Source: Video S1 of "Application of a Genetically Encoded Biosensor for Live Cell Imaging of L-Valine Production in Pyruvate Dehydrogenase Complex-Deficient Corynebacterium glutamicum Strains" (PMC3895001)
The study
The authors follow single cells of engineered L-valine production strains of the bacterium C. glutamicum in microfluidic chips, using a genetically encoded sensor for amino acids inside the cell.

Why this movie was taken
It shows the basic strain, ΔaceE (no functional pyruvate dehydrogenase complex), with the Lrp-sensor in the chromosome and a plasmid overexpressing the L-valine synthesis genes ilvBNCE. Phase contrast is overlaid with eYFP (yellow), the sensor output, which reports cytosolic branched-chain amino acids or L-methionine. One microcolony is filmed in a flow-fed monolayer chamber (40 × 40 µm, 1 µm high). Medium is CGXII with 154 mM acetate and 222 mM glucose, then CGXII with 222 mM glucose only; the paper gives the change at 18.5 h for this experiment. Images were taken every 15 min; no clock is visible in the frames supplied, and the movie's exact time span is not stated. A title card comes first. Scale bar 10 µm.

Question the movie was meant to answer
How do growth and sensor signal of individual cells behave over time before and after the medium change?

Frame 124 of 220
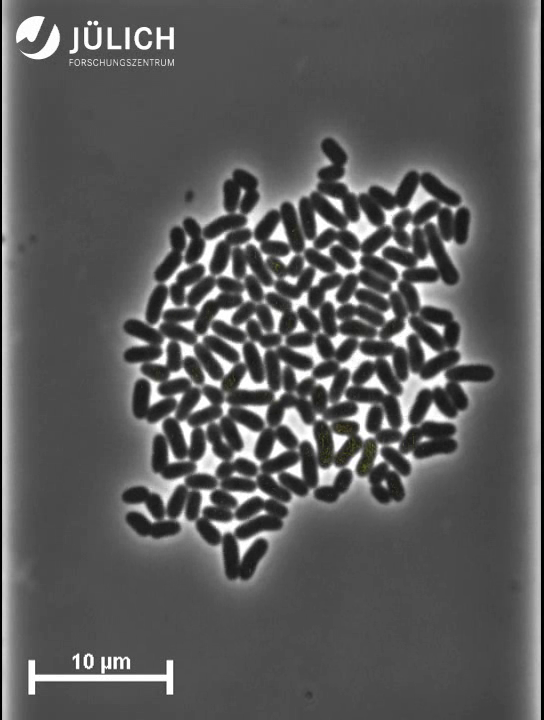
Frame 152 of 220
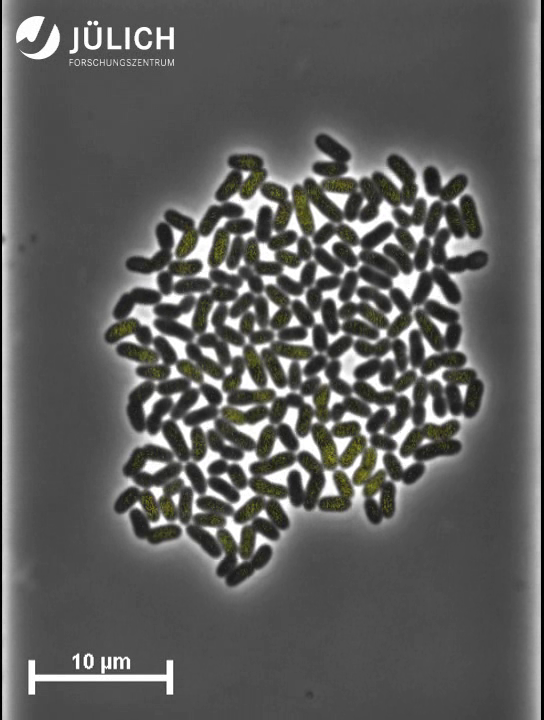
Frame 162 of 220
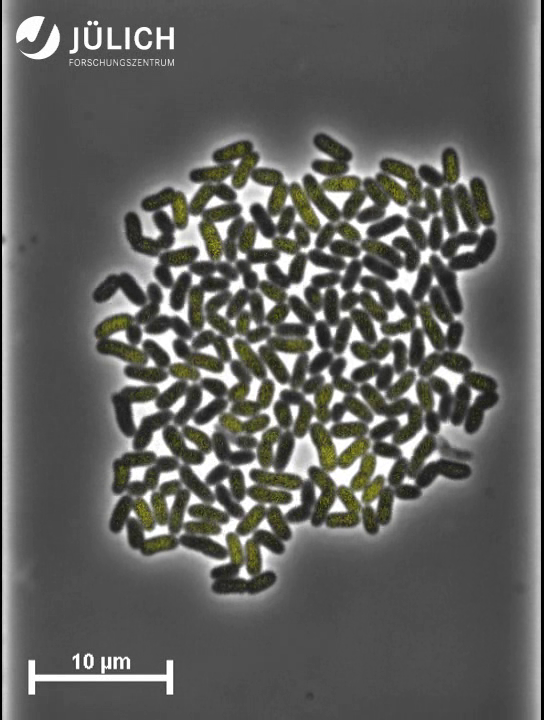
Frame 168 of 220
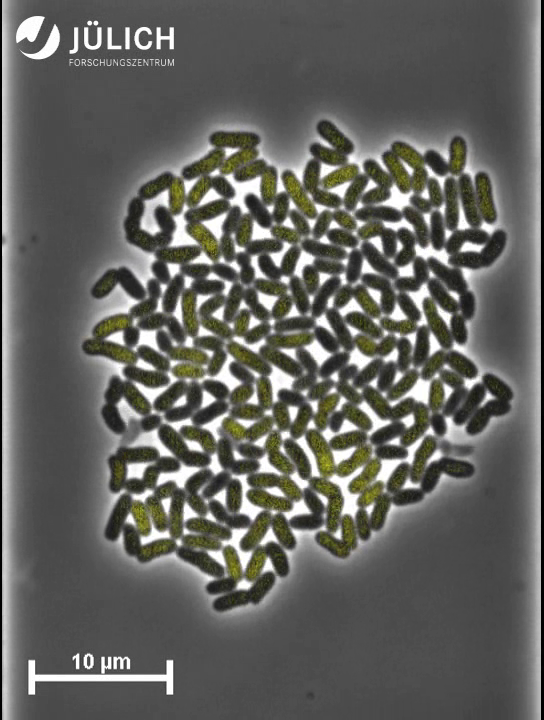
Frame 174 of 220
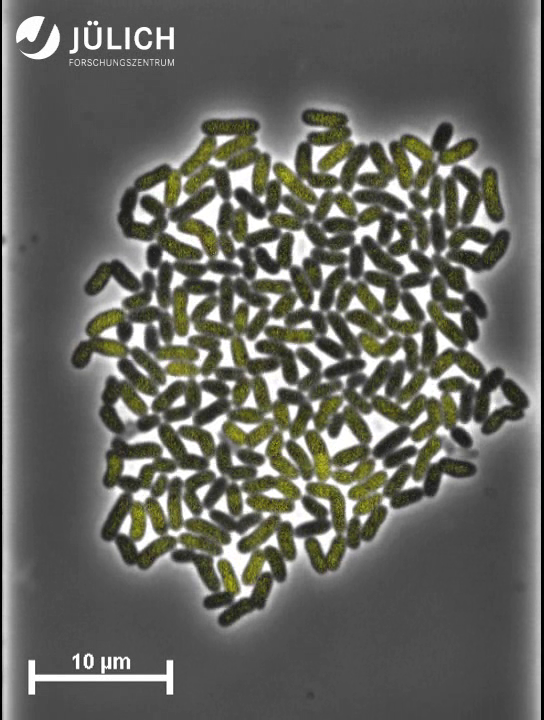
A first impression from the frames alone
Growth nearly stops after acetate removal, then restarts on glucose alone. Seen: total cell area gains under 3% over frames 129-143, then growth resumes and is fastest around 161-175, so this is not a simple decay of leftover acetate. Known: without PDHC the cells lack their main route from pyruvate to acetyl-CoA. Inference: the lag resembles adaptation, perhaps induction of pyruvate:quinone oxidoreductase plus acetate activation, or acetate shared between neighbours, or use of biomass released by lysed cells. The first clear pale remnants are seen near 162, after growth restarts, so lysis is unlikely to have started the recovery.

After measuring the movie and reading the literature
Bacteria pause, then regrow without their acetate
In the one colony available, engineered bacteria that normally need acetate almost stopped growing for roughly three to five hours after it was withdrawn, then slowly more than doubled the area they covered while the colony's average amino-acid sensor signal kept rising.

First, the limits. This is one colony, one switch. The tests that would fix the cause, a single pqo deletion under flow, protocatechuate-free medium and a logged medium change, cannot be run from these movies, and the only matched-medium comparison is not a clean control.

The strain lacks functional pyruvate dehydrogenase, its main route from pyruvate to acetyl-CoA, and is grown with acetate. The paper says the cells here 'gradually stopped growing' after acetate was withdrawn. In the movie growth does slow and nearly stops: cell area gains 2.4% over frames 130-142. It then restarts, peaks over 160-178 at about a quarter of the acetate-phase rate, and continues at roughly half that peak. The colony outline grows 2.2-fold from frame 140 to the end. Cell area, outline, expansion measured by optical flow and object number agree, and cells do not widen. With about half an hour per image, inferred from Fig 2C, the near-arrest lasts three to five hours and strong regrowth starts some 10-12 hours after the switch. Mean sensor signal rises throughout; whether each growing cell also brightens was not tracked. Simple exhaustion of leftover acetate cannot give a stop followed by a restart, so that part of the first reader's inference holds.

The cause is open. The ΔaceE Δpqo Δpgi colony shows no comparable restart, as a need for pyruvate:quinone oxidoreductase would predict. Against this, that strain has a second deletion, its colony was larger, it grew fast for about seven hours after the nominal switch, a pqo-deleted strain rises late in batch, and the literature calls this enzyme insufficient. Protocatechuate, which the authors propose for rare slow growers, would arrive by flow. Outer bands do restart first at 152-158, but the deepest band is highest by 158-166, and outer bands already read higher during the pause, so this evidence is modest. A disturbance of the feed, including returning acetate, fits the pulse-like restart and cannot be excluded. Lysis is unlikely as the trigger, judged by eye. In ΔaceE with BHI at least one of five arrested glowing cells later divides, a weak partial repeat in another medium.

The paper holds hints: Fig 2C panels grow larger and the batch ΔaceE curve dips and rises. It gives no growth curve for this colony and does not describe the restart. What is left as new is a measured correction to one caption, in one colony; the proposed mechanisms are largely known or already suggested by the authors.

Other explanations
1. Medium handling (returning acetate, flow or temperature disturbance): about 32%, not testable here. For: restart is a pulse that peaks and falls by half; outer bands lead; S2 grew fast for about 7 h after the same nominal switch, so acetate loss at the chamber is poorly timed; one colony only. Against: mean yellow signal rises through pause and restart (one-image dip at 212); no background step; S2 shows no matching pause, though whether it shared the channel or chip is unknown.
2. Acetate shared between neighbours: about 7%. Against: outer bands lead at 152-158. For: the deepest band is highest from 158-166 on, so it is not excluded.
3. Feeding on lysed cells: about 3%. Against: growth already rising at 144-158, before clear remnants seen near 160-162; lysis was judged by eye, not counted.
4. Measurement artefact: under 2%. Against: area, outline, flow and object count agree.
5. Suppressor mutation: under 2%. Against: raised divergence in every depth band and fluorescence tercile, not one sector; no lineages were traced.

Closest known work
PMC3895001 (source, opened; nearest): rare non-producing cells keep growing slowly without acetate; protocatechuate or bypass proposed; batch curve dips and rises. Left as new: a colony-wide near-arrest and restart under flow in one producing ΔaceE colony, with rates.
PMC4625470 (passages opened; nearest outside the source): PDHC-deficient strains typically cannot grow on glucose without acetate or ethanol; PQO plus acetate activation is insufficient. Differs: slow growth seen here.
PMC10128138 (passages opened): protocatechuate is standard in CGXII and an extra carbon source; no aceE mutant or acetate switch.
PMC6691914 (one passage opened; uninformative on this point).
PMC3640066 (not opened; search abstract only): E. coli cells pause and resume at a sugar shift.
No paper found describing this pause and restart, but the search covers only titles and abstracts of open papers and did not reach the older ΔaceE and pqo papers.

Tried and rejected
Full-resolution TV-L1 flow returned no output; half-resolution iterative Lucas-Kanade was used. Three thresholds were tried; the strictest loses bright cells late. S3 area unusable because focus and overlay jump. S4 total yellow area rejected because new cells light up; objects merge, so lengths there are by eye. A dependence of restart on local fluorescence was tested and not found: terciles 0.0163, 0.0189, 0.0158 at 152-158. The stronger claims 'needs pqo' and 'nearly every cell restarts' were dropped: the first lacks a clean control, the second was not counted per cell.

